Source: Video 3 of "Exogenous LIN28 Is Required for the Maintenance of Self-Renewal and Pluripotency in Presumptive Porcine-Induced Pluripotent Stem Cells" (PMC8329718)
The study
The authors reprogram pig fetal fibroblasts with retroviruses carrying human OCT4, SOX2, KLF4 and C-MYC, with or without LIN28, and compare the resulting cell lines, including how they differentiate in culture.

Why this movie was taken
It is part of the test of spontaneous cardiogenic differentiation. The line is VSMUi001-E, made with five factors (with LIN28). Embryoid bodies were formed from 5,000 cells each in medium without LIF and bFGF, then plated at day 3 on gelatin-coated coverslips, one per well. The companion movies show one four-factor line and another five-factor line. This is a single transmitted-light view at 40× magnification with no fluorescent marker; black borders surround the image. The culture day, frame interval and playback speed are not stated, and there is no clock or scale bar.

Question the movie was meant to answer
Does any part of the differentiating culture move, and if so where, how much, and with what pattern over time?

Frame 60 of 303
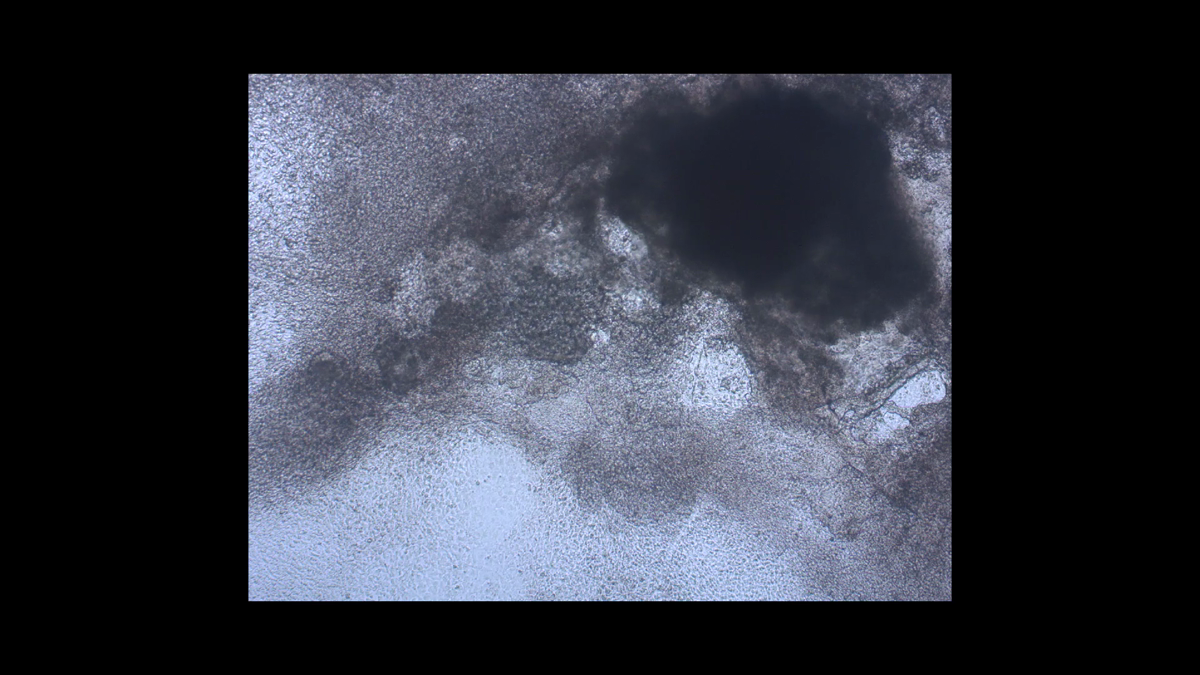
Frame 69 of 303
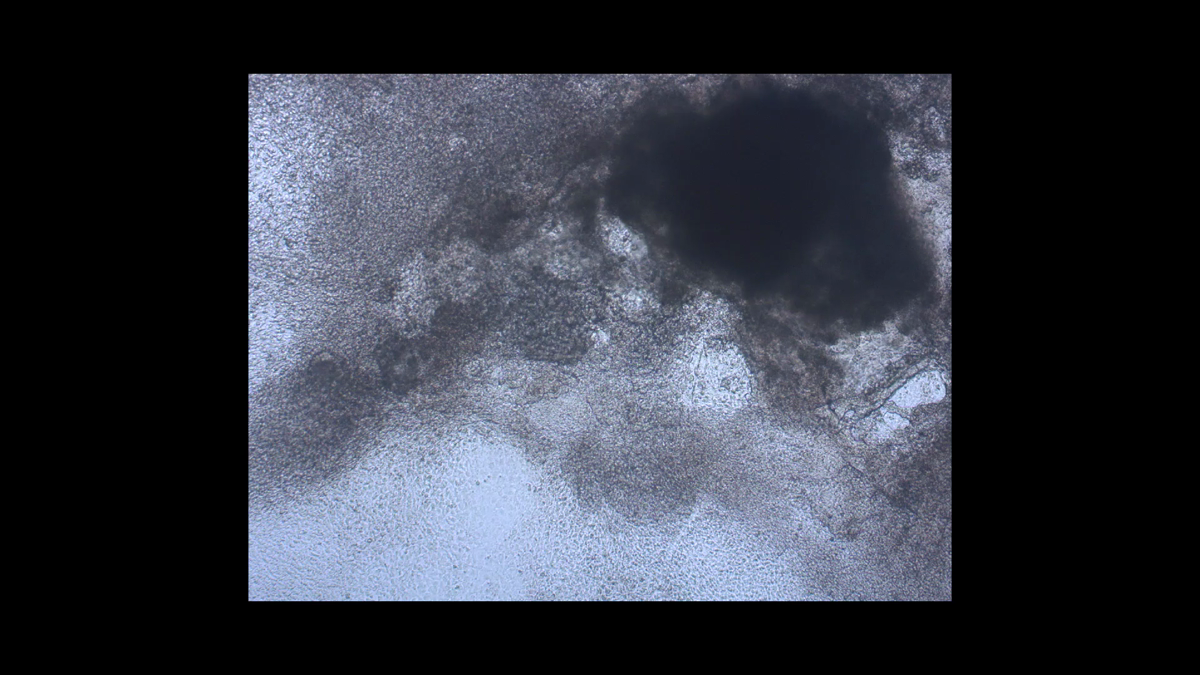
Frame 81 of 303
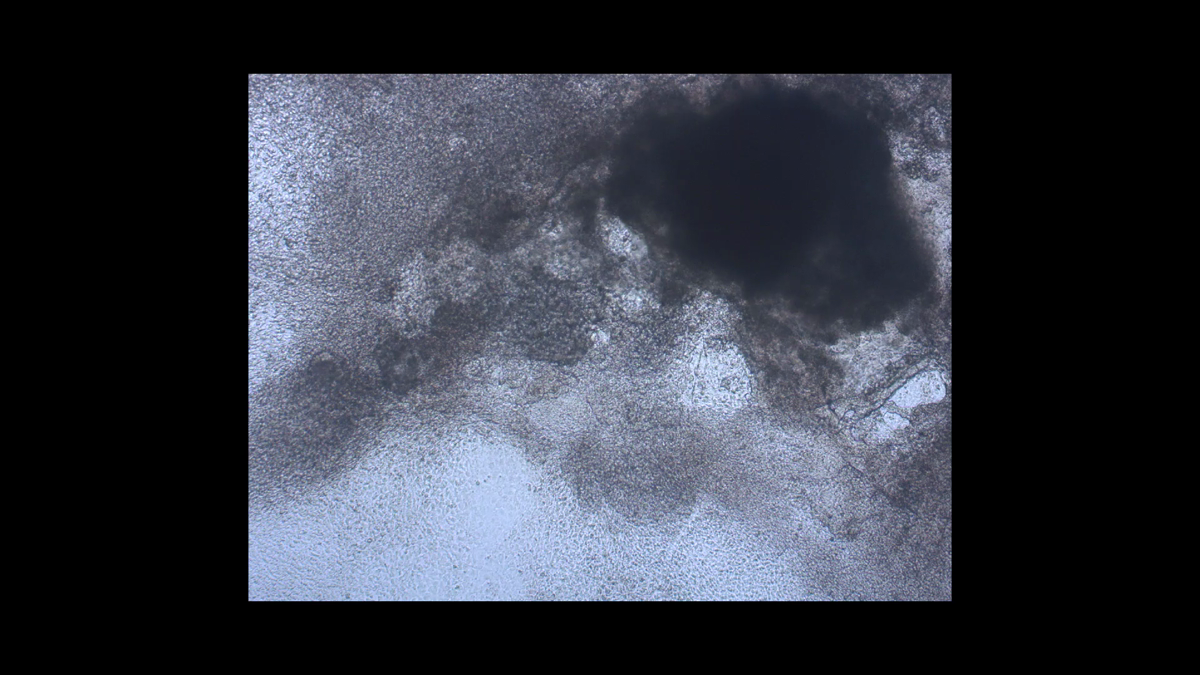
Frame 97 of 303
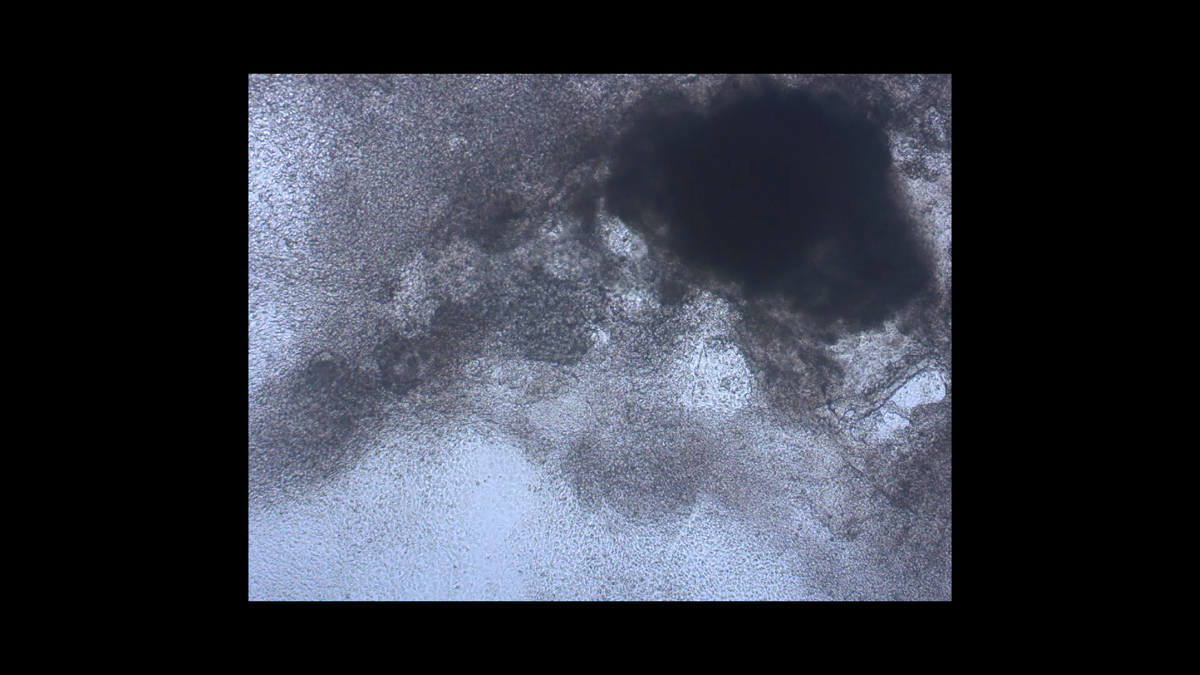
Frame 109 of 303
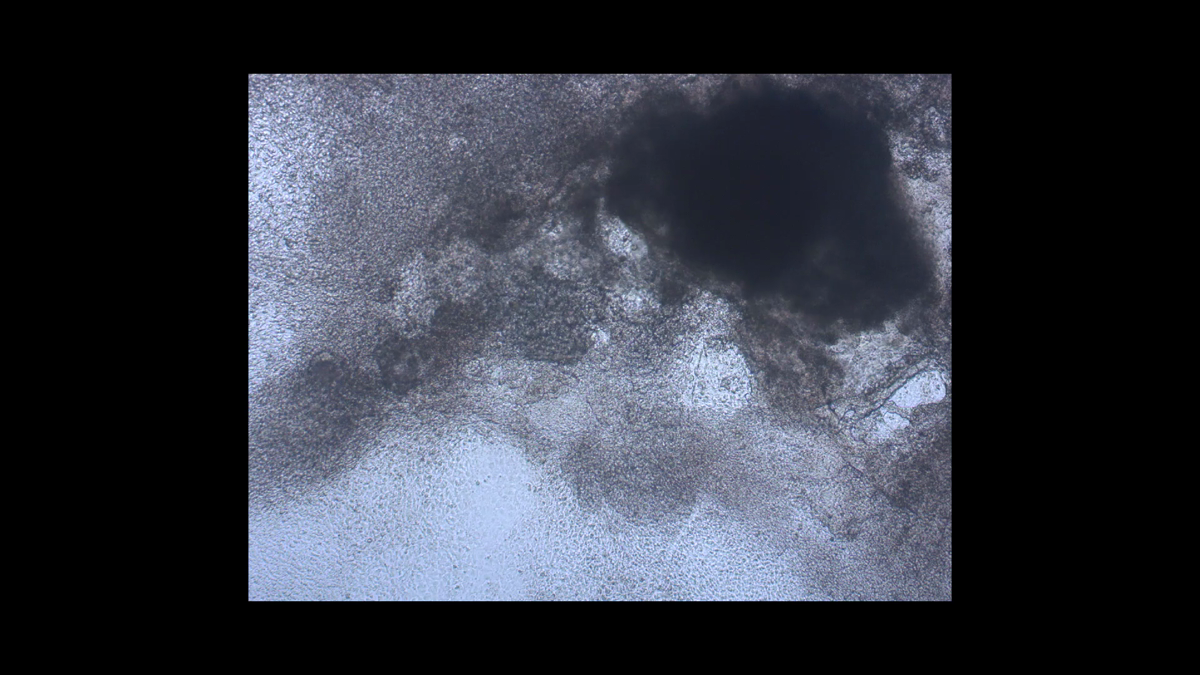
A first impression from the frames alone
The strip leads both contraction and relaxation, with a lag that may be a sizeable part of the cycle. When a beat is caught starting, the strip is ahead (frames 79, 145, faintly 283), and when caught ending, it is home first (55, 121, 157, 295). In beat 5 the strip is half displaced while the patch has barely moved; 12 frames later the strip is at rest and the patch still displaced. The lag is therefore under one or two image steps, but could be several frames of a cycle of about 34 over a short distance. In well-coupled heart muscle, excitation over such a distance normally takes a very small part of a beat. A lag this large would suggest slow, poorly coupled conduction in immature tissue, or different contraction kinetics or loads in two cell groups. A lag at the end larger than at the start would favour slower calcium removal or heavier load in the patch over pure conduction delay.

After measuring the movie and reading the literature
Beating pig tissue: one side starts, relaxes first
In a beating patch grown from pig stem cells, a strip on one side was ahead in both beats caught starting and let go before the neighbouring patch in all nine beats; similar patchy timing is already known in human stem-cell heart sheets.

The cause of this timing difference cannot be tested in this movie: there is no calcium, voltage, force or cell-type marker, and playback speed is unstated. What can be tested is the order of movement, and it holds.

The movie shows a new picture only about every six frames, so each beat of about 34 frames is sampled five or six times. I measured displacement by optical flow and gave each of nine beats its own start time. The strip was ahead in 2 of 2 beats caught starting (0.71 against 0.53 of full travel; 0.42 against 0.14) and nearer rest in 9 of 9 releases. Resting noise is 0.02-0.03. The faint third early start at frame 283 is within noise, and in beat 3 the patch core was already half displaced. Local shortening gives the same order in 2 of 2 onsets and 9 of 9 releases, so the difference is not simply motion handed on by neighbours, though active and passive shortening cannot be separated.

The reading needs correction. The onset lag is small, about half a frame (1-3% of the cycle), rests on two beats and doubles if beat 3 is left out. The release lag is about 2.4-2.7 frames (7-8%). The difference, 2.29 frames, has a 95% range of 1.53-3.18, and one shared delay fits worse. The patch's west edge starts last yet relaxes about with the strip. By the reader's own criterion this favours longer contraction in the core, from kinetics or load, plus a small activation delay. Against a simple wave, the zone between them shortens as early as the strip, though that signal is noisy. In the strip, intermediate pictures may be partly blended.

In movie 1 one area led in 8 of 8 sampled onsets and was clearly first home in 9 of 13 beats, with none reversed. In movie 2 the lead was seen in 4 of 6 onsets and 4 of 6 releases, but the other area also made extra movements, so the order there is looser and a plain delay remains possible.

The source paper outlines strip and patch as one beating area and gives no timing in the text, figures 6-7 or supplement viewed. The kind of finding is known: human iPSC sheets on rigid surfaces start nearly together but differ in contraction duration between neighbouring squares (PMC9299844). What is left is a single pig example. High-speed calcium or voltage imaging would separate delay from duration.

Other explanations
1. Slow, poorly coupled conduction as sole cause in this movie (about 10%); as part of the onset lag it is likely. For: strip first, west edge last. If playback is real time at 30 frames/s and the Fig 6A bar applies (about 1.6 um per pixel, my reading of), 240 um over the lag gives roughly 1.3 cm/s apparent mechanical speed (about 0.4-4). Pure mouse stem-cell strands conduct at 5.5 +/- 1.5 cm/s (PMC4585316). Against: a single delay fails. Untested: voltage or calcium.

2. Passive mechanics, patch held or pulled by neighbours (about 15% as main cause). For: both sides converge on a still line near x = 585, with stretching zones beside the core. Against: the core itself shortens (-0.032) and stays short after the strip has relaxed in 9 of 9 beats. Active and passive shortening cannot be separated here.

3. Recording artefact (about 5%). Against: row-matched regions keep the order; a column-wise scan should delay onset and release alike. For: in the strip, partly moved pictures match a blend of two states as well as or better than a shifted one (frame 84 error 7.76 vs 10.95), so exposure averaging or frame mixing is possible there; core pictures favour movement. Averaging over time would not by itself reverse or create order between regions.

4. Independent foci: not supported here (one-to-one in 9 of 9); possible in movie 2, where the top area shows extra movements.

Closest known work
Nearest: PMC9299844 (opened in passages): human iPSC heart monolayers on glass or plastic; start times nearly synchronous (10-90% spread 38 ms), contraction duration much more variable (150 ms), neighbouring squares differing despite identical action potentials; attributed to heterogeneity on a rigid surface. Same: small onset spread, larger duration/release spread. Different: pig cells, plated embryoid body, no electrical recording. Left as new: only a pig example, one strip-patch pair.

PMC7511828 (opened in passages): contraction starts at several sites not following electrical order; relaxation begins centrally, with passive stretch suggested. Same: contraction and relaxation follow different spatial orders. Different: here the core relaxes last.

PMC4585316 (opened in passages): slow, heterogeneous conduction in mouse stem-cell strands, measured electrically; here only motion is seen.

PMC5805275 (not opened): motion-analysis tool.

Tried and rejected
Intensity principal components gave the same order but understate core motion, so optical flow replaced them. Folding at one fixed period smeared beats because intervals vary. One shared delay for onset and release was tested and fits worse. Blend-versus-movement did not support true intermediate positions in the strip. First movie-1 fit returned nothing; the simpler rerun has no error bars and had a drifting baseline, so the per-beat count with local baseline replaces its numbers. Lead at frame 283: within noise. Two searches on pig iPSC heart timing found nothing specific.

